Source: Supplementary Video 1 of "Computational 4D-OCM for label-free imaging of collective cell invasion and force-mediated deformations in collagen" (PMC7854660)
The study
The authors use label-free optical coherence microscopy (OCM, which records scattered near-infrared light) to film multicellular spheroids embedded in dense 3D collagen (6 mg/mL), and the collagen around them, over two days.

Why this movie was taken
It follows one spheroid made only of adipose stromal cells from subcutaneous fat of lean, wild-type mice, starting soon after embedding. No dyes or beads are used. Top left: OCM scattering from cells and collagen alike, in one plane through the spheroid's centre. Top middle: same plane, with regions whose speckle fluctuates quickly (computed 'cell' channel, mainly live cells) in green. Top right: top-down projection of the 'cell' channel, coloured by depth relative to the spheroid centre (blue -100 to red +100 µm). Bottom left: 3D rendering of the 'cell' channel, seen obliquely. Bottom middle: the same, cut away to show the interior. Imaged every 40 min for 48 h; clock in HH:MM. Scale bars 200 µm.

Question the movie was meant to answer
How do the shape and internal structure of the spheroid, and the positions of its cells relative to the collagen, change over time, if at all?

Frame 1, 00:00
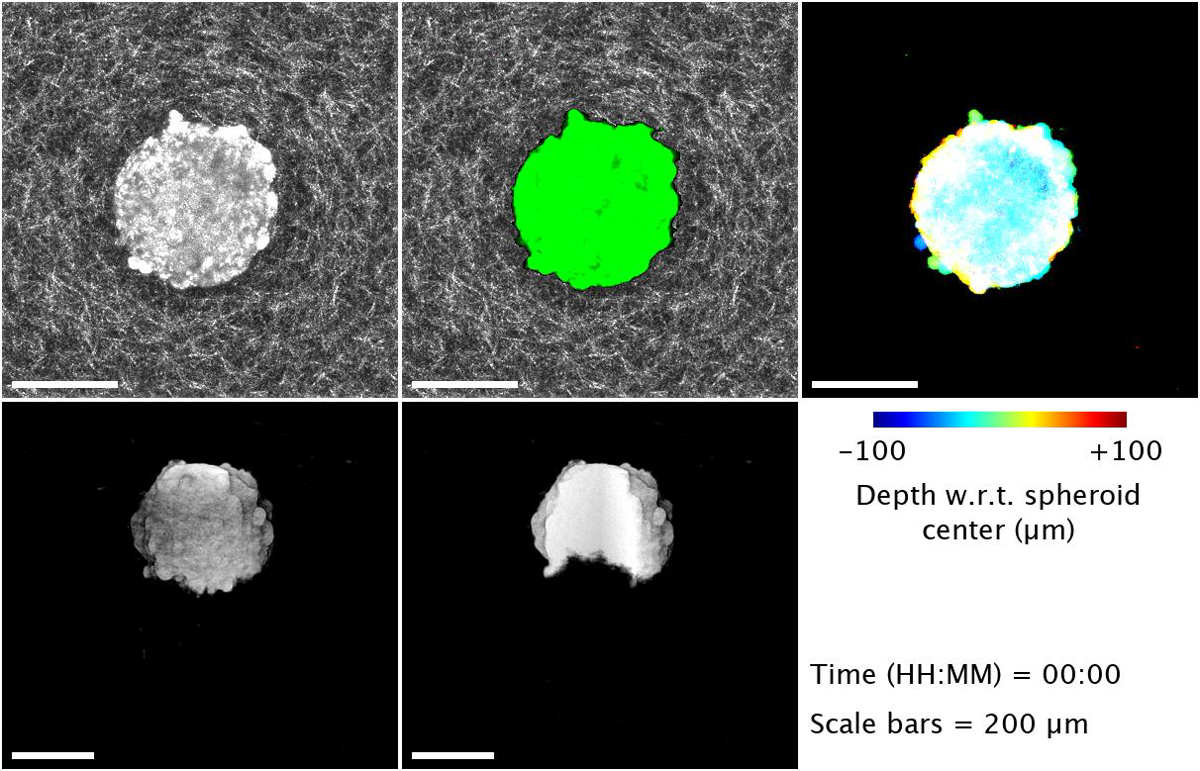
Adipose stromal cells are fibroblast-like residents of fat, a mix that includes adipocyte progenitors. Here they have been packed into a ball about 300 µm across and enclosed in a dense mesh of collagen I-like fibres. In spheroids, cadherin contacts and actomyosin tension normally hold cells together, while integrins let the surface cells grip collagen, pull on it and, with protrusions and proteases, crawl in. The experiment sets cohesion against invasion: at 6 mg/mL the pores are probably narrow, so an escaping cell must deform, remodel or digest its way through.

For now the spheroid is compact and has not invaded. Its outline is nearly circular, scalloped by rounded, cell-sized bumps with no long protrusions, which suggests surface cells that are still loosely attached and have not yet spread on the matrix. The fast-fluctuating 'cell' signal, driven largely by intracellular motion, fills the central plane almost completely, and the cutaway shows no cavity; its missing underside may be light lost through the thick tissue rather than absent cells. Nearby fibres lie randomly or loosely curve around the ball, without radial tracts, so there is no sign yet of sustained pulling. The curving was perhaps set when the gel formed around the spheroid.

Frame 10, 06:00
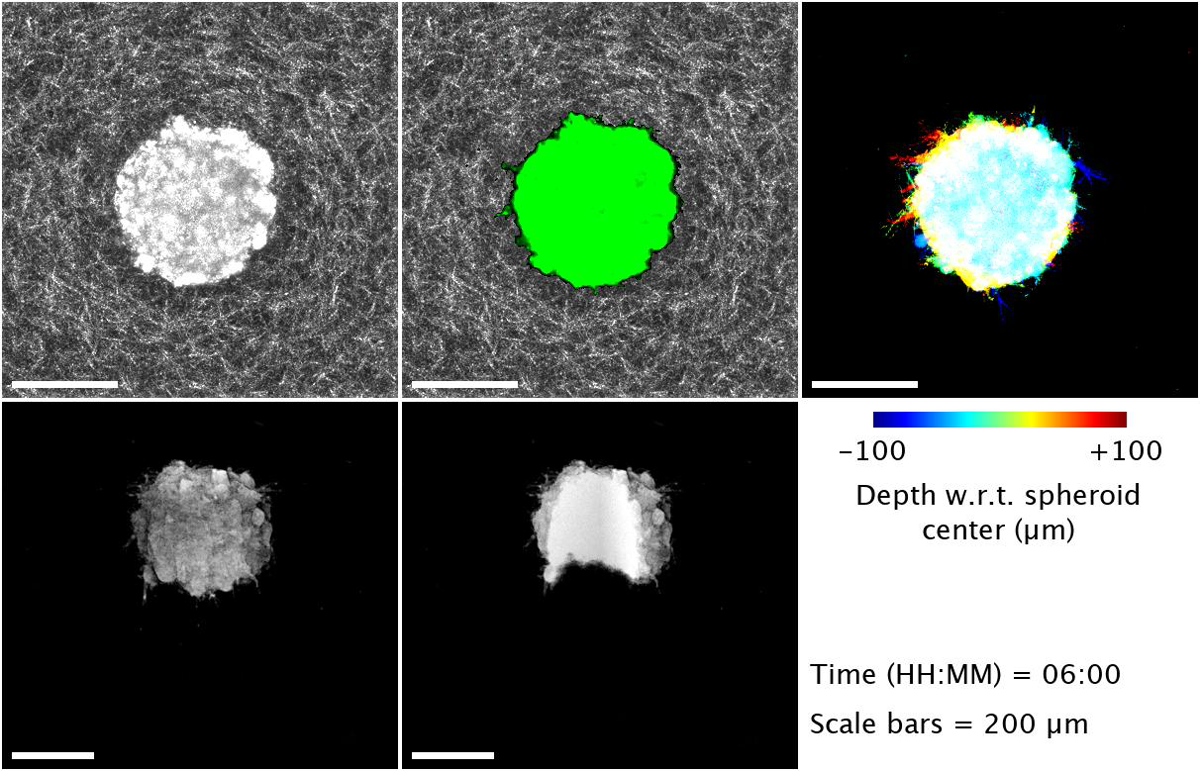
Surface stromal cells have begun probing the collagen, ending the uninvaded state. The first fine spikes appear around 02:00 on one flank, at positive depths well off the midplane. They then lengthen and multiply, and later ones emerge elsewhere, including at negative depths. By 06:00 several reach roughly 50 µm beyond the outline, some of them branched. In other 3D collagen cultures, cancer cells extend branched processes with a microtubule core sheathed in actin (PMC5893312). Here most rounded bodies remain seated in the surface, so this looks more like anchoring and exploration than escape. The lag probably reflects recovery after embedding and the building of integrin adhesions.

The ball keeps its diameter, yet it is already drawing in the gel on all sides: collagen 50 to 80 µm from the surface creeps toward it by about 0.2 µm at 02:00 and 0.7 µm at 06:00, less farther out. The surface cells are therefore probably pulling as soon as they grip, as fibroblast spheroids do right after embedding (PMC13738475); ocular fibroblasts that extend and retract processes without migrating also displace collagen (PMC2764386). No radial tracts result yet. Inside, the few patches lacking fast fluctuation in the central plane have nearly vanished, perhaps because cells there became more active or closed gaps, though the signal threshold could contribute.

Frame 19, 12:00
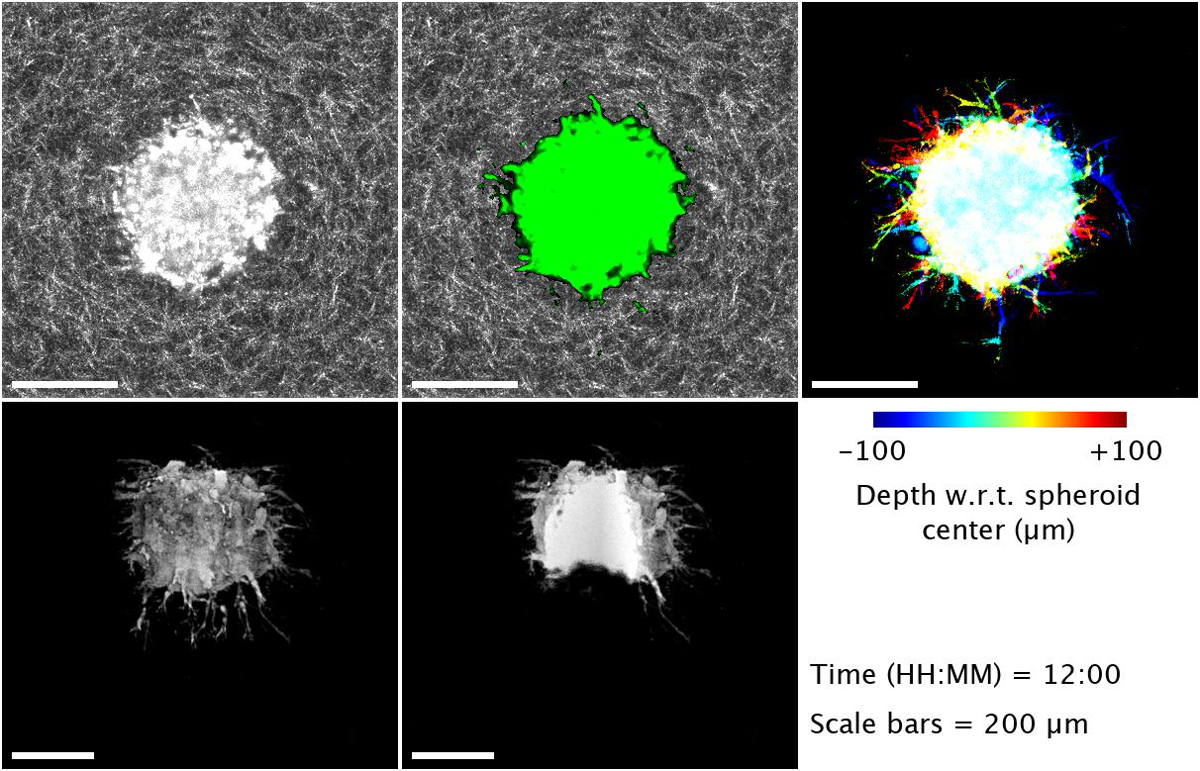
Stromal cells have moved from scattered probing to sustained, spheroid-wide invasion. Processes now leave the surface around nearly the whole perimeter and at all depths, including the midplane; the longest reach about 100 to 110 µm. Many persist and branch, suggesting stable integrin adhesions. One deep process had gained most of its length by 09:20, curving around the ball rather than running straight out, perhaps along circumferential fibres. Another forks at its tip as it climbs toward the midplane, consistent with a search for passable routes through tight pores. The detached patches of 'cell' signal in the central plane are probably slices through such processes, not freed cells.

Rounded surface bumps are giving way to spikes, and small gaps open in the rim, suggesting that surface cells are elongating and loosening their packing. One rounded cell on the flank stays put. Most cell mass remains in the core, whose diameter barely changes. The inward pull on the gel grows and spreads: collagen 50 to 80 µm away has moved in about 1.3 µm, and collagen 110 to 150 µm away, beyond nearly all the process tips, about 0.7 µm. Tension is therefore carried through the fibre network ahead of the cells, without forming clear radial tracts.

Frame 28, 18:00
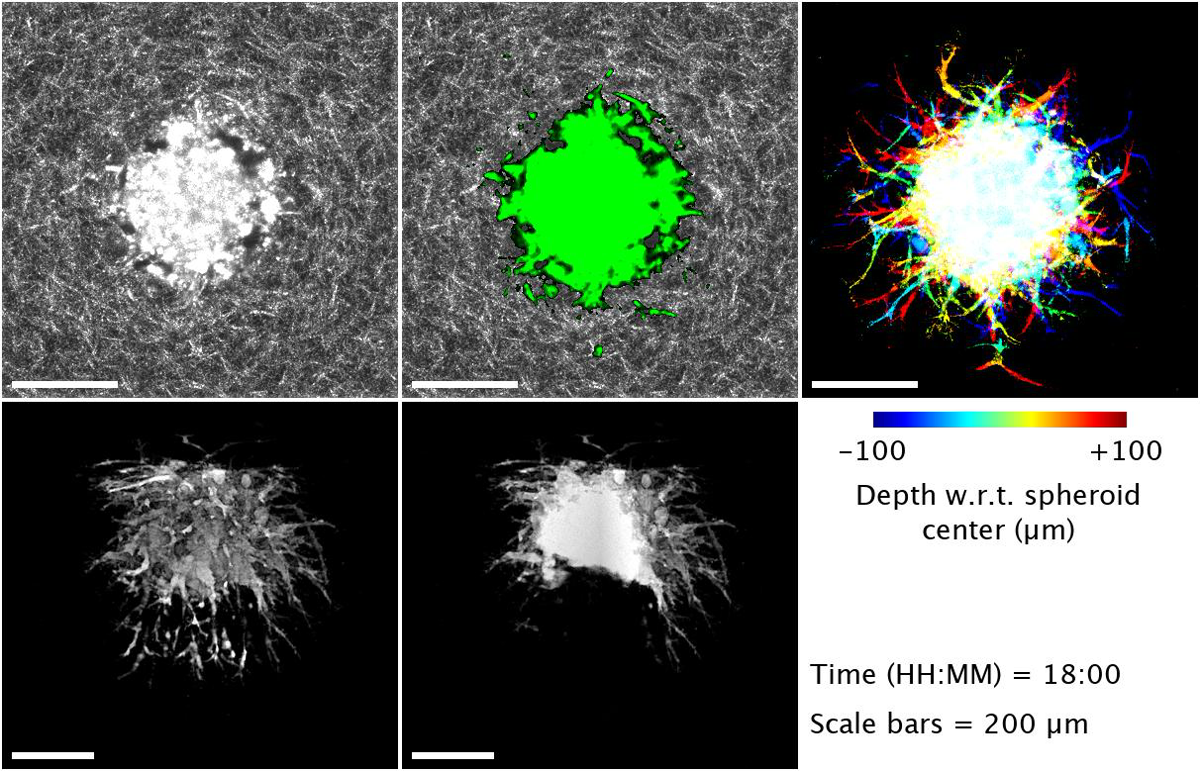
Surface stromal cells are moving from extending processes to leaving the ball, and the core is separating from its collagen wall. From about 14:00, dark pockets lacking both cell and fibre signal open at the rim and widen, while the bright core narrows to roughly 280 µm. They lie within the original outline, and the gel facing the two main pockets has moved inward by just over 2 µm, so the wall is not retreating. They are probably fluid-filled space vacated as cells crawl out and the remaining mass compacts, more than digested collagen. Elongated cells still bridge them, probably anchored on both sides.

Invading processes are now longer, thicker and mostly radial at every depth. The forked deep process crosses the midplane by 14:40 and reaches about +100 µm, some 190 µm beyond the surface. By 18:00 its inner shaft has largely vanished while a compact body sits in the midplane, consistent with a cell releasing its rear and migrating free. Bulges along strands beneath the ball may likewise be advancing cell bodies. The rounded flank cell remains. The gel is still being drawn in on all sides, yet no clear radial fibre tracts have formed.

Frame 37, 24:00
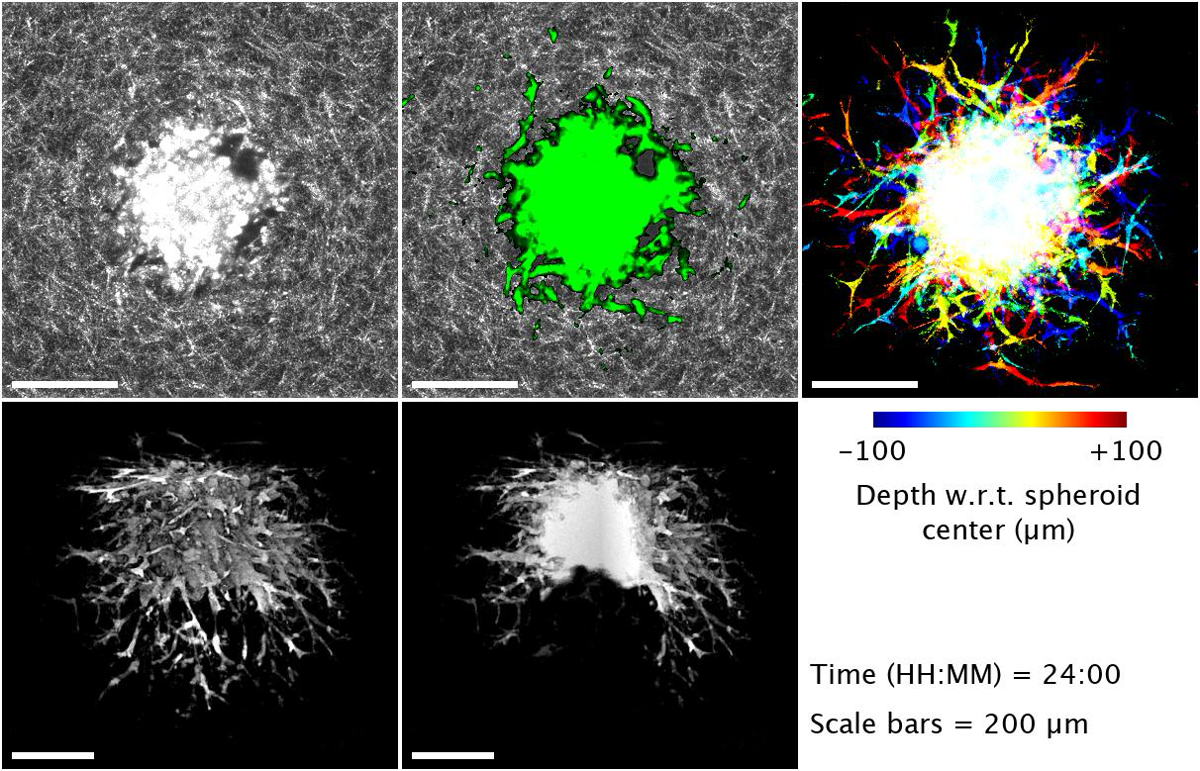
Invasion is shifting from processes anchored in the ball to whole cells travelling through the collagen. Around much of the perimeter, the strands now carry thick, triangular or spindle-shaped bodies well outside the core, several apparently separate from it. The invading front has gained roughly 40 to 50 µm in places.

The cell that left the midplane continues to support the idea of free migration: its body shifts gradually to clearly positive depths, following the long process it had already sent up, which now runs tangentially. This fits mesenchymal migration, in which a leading process grips the matrix and actomyosin contraction hauls the nucleus and rear along, but squeezing and proteolysis cannot be told apart here.

At the rim, one pocket has become broader and rounder, with slender cells still bordering its outer wall, while others have narrowed or filled, so these spaces are being remodelled as cells move. Most mass stays in the compact core, and the rounded flank cell remains. The cells keep hauling the gel inward: collagen 110 to 150 µm from the original surface has now moved about 1.6 µm and the movement is detectable beyond 200 µm. Radial fibre tracts are still not evident, so this pull spreads without large-scale alignment visible in this plane.

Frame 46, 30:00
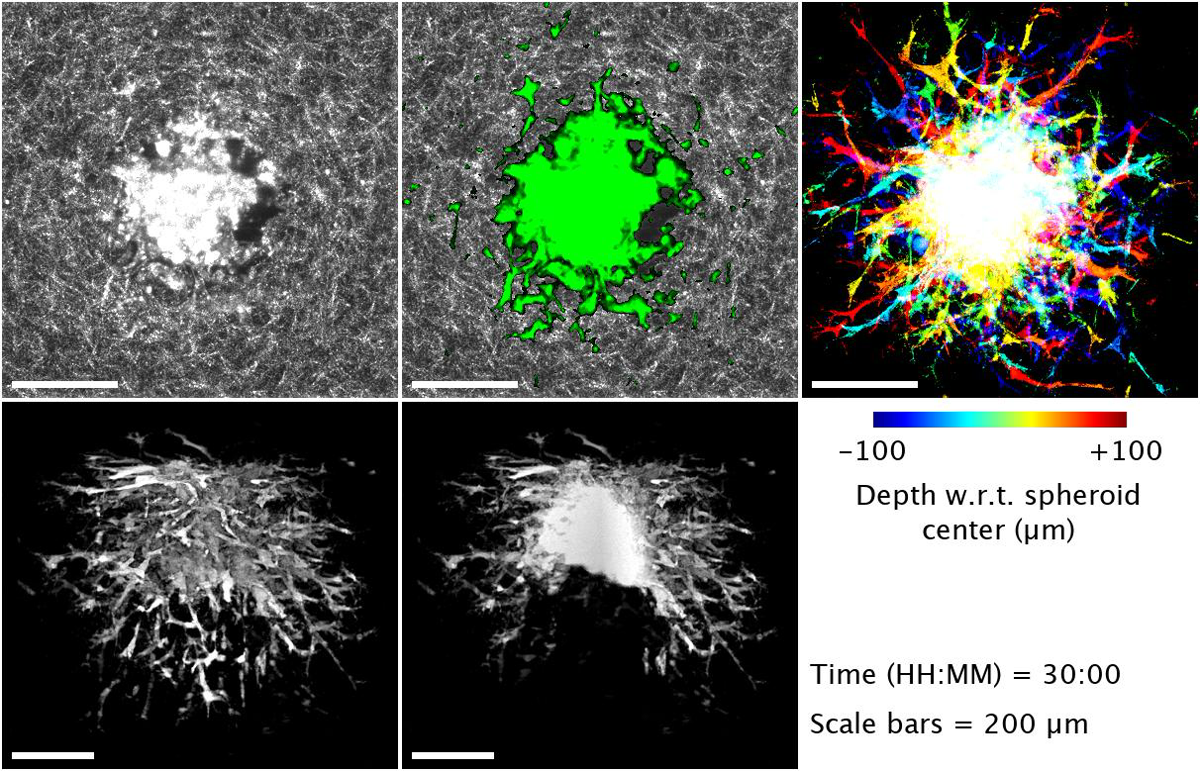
The core appears to be losing some mass as well as compacting, while the invaded shell fills with cells. One rim pocket widens mostly between about 25:20 and 28:00, then holds at roughly 90 to 100 µm long and 40 µm wide. Beside it, cells bridge and narrow the older pocket, and by 30:00 a new gap has opened on the opposite shoulder. The dense scattering core has shrunk to about 230 µm across, and its cutaway profile has become more dome-like, so departure and contraction are probably both emptying the rim.

Outside, thick spindle-shaped and stellate bodies are more numerous below the core and at all depths. One branched cell near the midplane keeps its place while its arms extend or reorient, as expected of a cell testing several adhesions. The front now stands about 190 µm beyond the original surface around half or more of the perimeter, roughly 350 µm from the spheroid's centre, and the longest strands reach over 300 µm beyond the surface. The rounded flank cell is still immobile, so invasion is not universal. Collagen 110 to 150 µm out has been drawn in by about 2.2 µm in total, yet it shows no clear radial tracts: the pull is broad and sustained, but strong bulk alignment does not follow. Local proteolysis remains possible.

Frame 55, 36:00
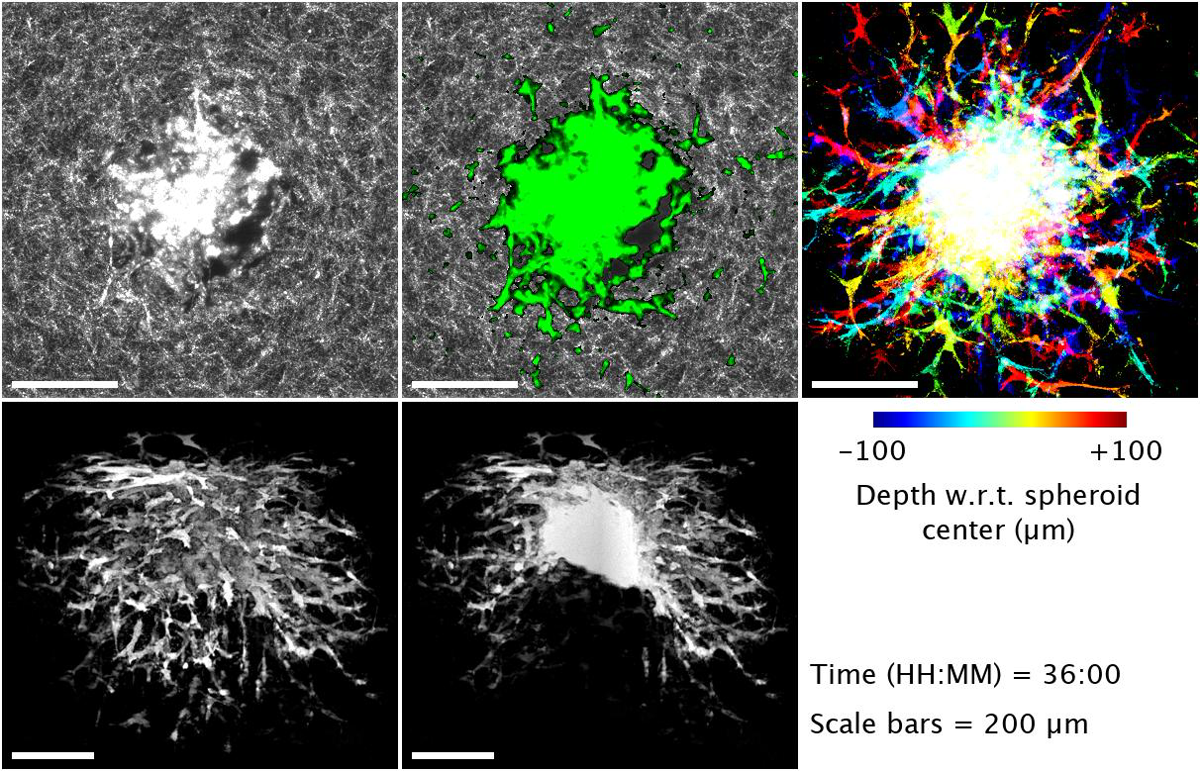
The stromal core is loosening as cells redistribute into the surrounding shell. Its strong scattering has become patchier and its outline more ragged, while in the cutaway the dome gives way to a blockier mass of similar height. Further departure and rearrangement of cell contacts could both explain this. The broad rim pocket gradually becomes a crescent, narrowing at its upper end as it extends along the core's lower flank, so cells appear to be reshaping the space rather than simply enlarging it.

Outside, spindle-shaped and stellate cells form a more crowded, branching shell, and along about a third of the perimeter its front has reached the limit of the field. Their bodies shift outward unevenly, and arms reorient or run sideways, consistent with repeated adhesion, traction and steering around tight pores. The rounded flank cell is still there and has not moved, although neighbours now partly overlie it; its fast-fluctuating signal persists, so it is probably alive but has not polarised. A few bright strands radiate from the core in the midplane, some overlapping invading cells, but the collagen as a whole still lacks clear radial tracts.

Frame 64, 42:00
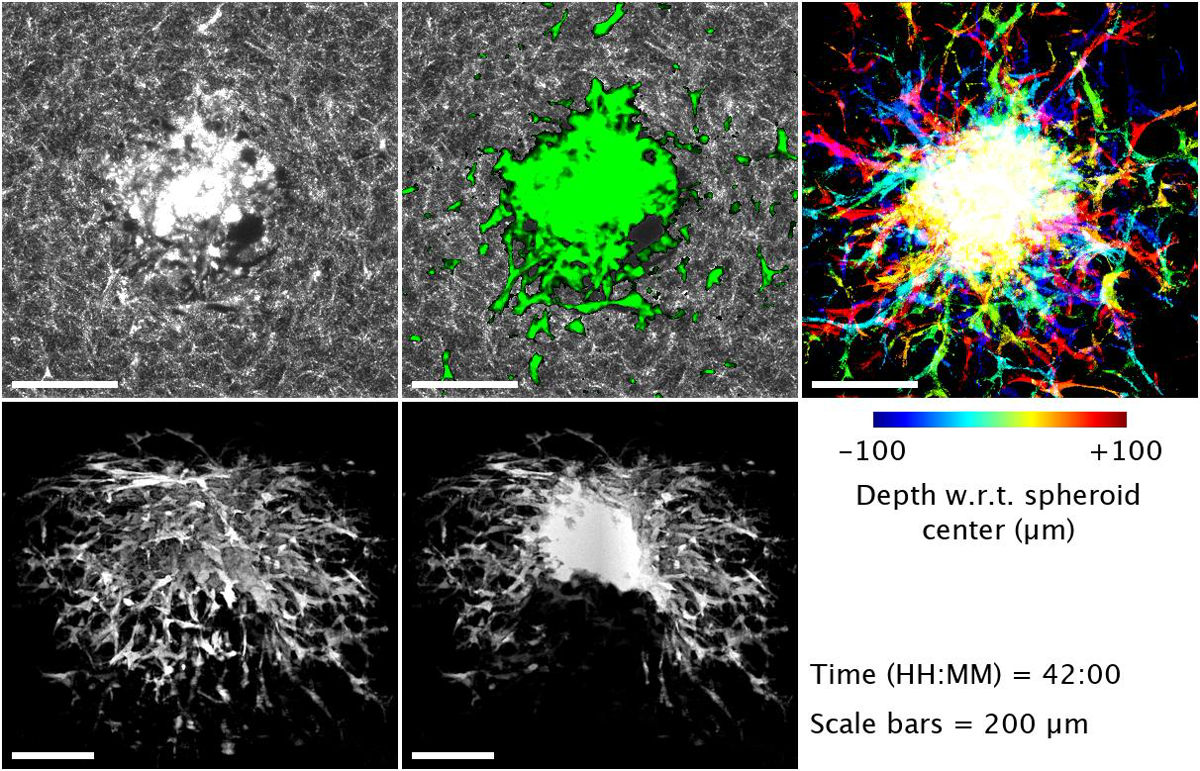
Within view, invasion has slowed from net expansion to turnover in an established shell: the stromal cells keep moving and changing shape, but the share of collagen they occupy out to about 165 µm from the original surface no longer rises. The true front cannot be judged, because it has left the field along about 40% of the perimeter. Below the core, a stellate cell near the midplane draws out into a longer, slimmer form. On the outer flank, a cell at positive depth spreads into a triangular body with arched arms. Such switching fits repeated cycles of adhesion, retraction and repolarisation in a mesh that probably resists straight travel.

The crescent pocket persists until about 40:00, then closes at its ends into a rounder space, apparently as cells fill or cross its tips; a small new gap opens on the opposite lower flank. The core remains compact but ragged, with most remaining mass there. Sideways processes now line its lower edge. The bright radial midplane strands have weakened, so they were probably passing cells or transient tension rather than lasting collagen tracts. The inward creep of the gel is also slowing, adding less than 0.5 µm over these six hours, as if cell tension and matrix resistance were approaching balance.

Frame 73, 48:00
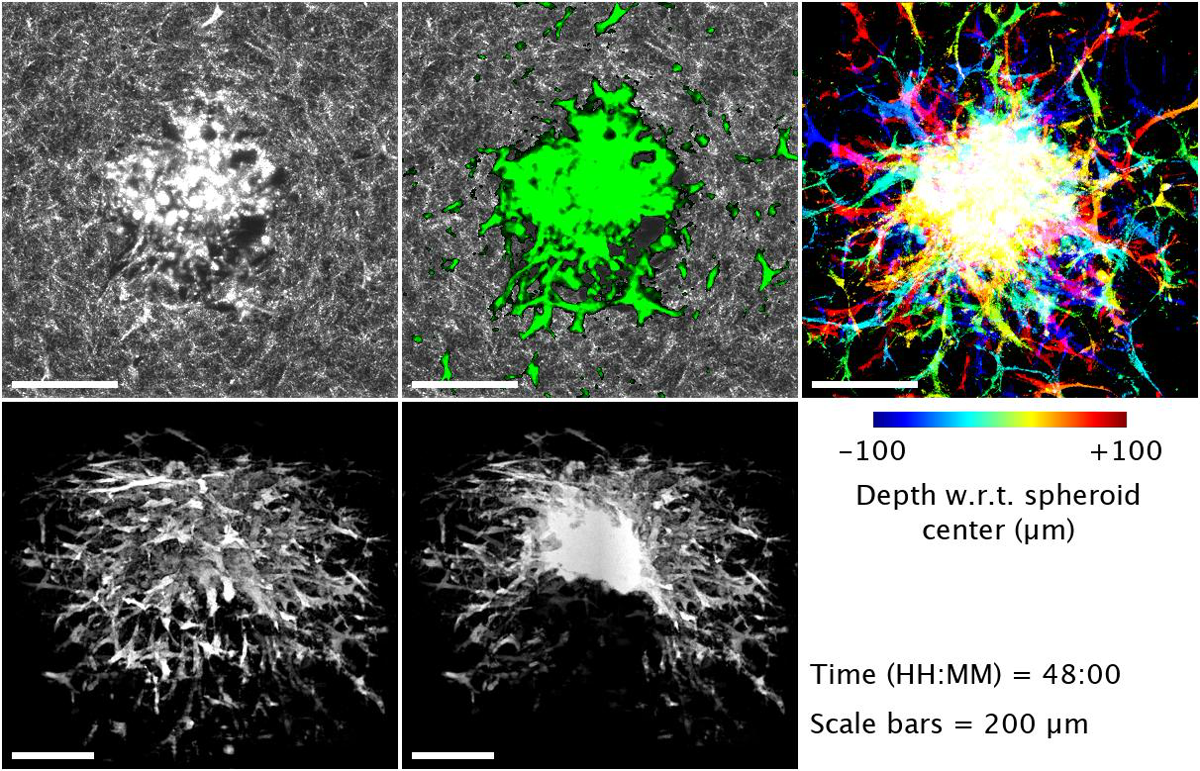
The remaining core keeps dispersing while the stromal cells turn over within a shell whose visible extent hardly changes; with half of its front out of view, a true steady state cannot be claimed. The core's dense scattering breaks into separate bright, cell-sized grains and its strongest part shrinks further, as expected if cells depart or cell contacts weaken, although the cutaway keeps its height. Beneath it, dark spaces open between slender cells, so the core's lower edge becomes an open mesh, and the pocket on the lower flank extends downward into it.

The sideways strand under the core persists as a thin, concave cable ending in a triangular cell, while neighbouring cells form more radial fingers, which suggests cells held under tension between adhesions. The rounded flank cell is still in place, within about 10 µm of where it began. The gel, drawn in by nearly 2.5 to 3 µm at 110 to 150 µm from the original surface, shows no further net movement between 42:00 and 47:20, so cell pull and matrix resistance are probably in balance.

In the final 40 minutes the whole plane changes at once, collagen included: the shoulder pocket looks larger and a hole appears near the top. A small shift of the imaged plane is likely, so these are not safe signs of biology.

Over 48 h, the compact ball has become a smaller, porous core within a branching shell of invading cells, without clear lasting radial collagen tracts in this plane.

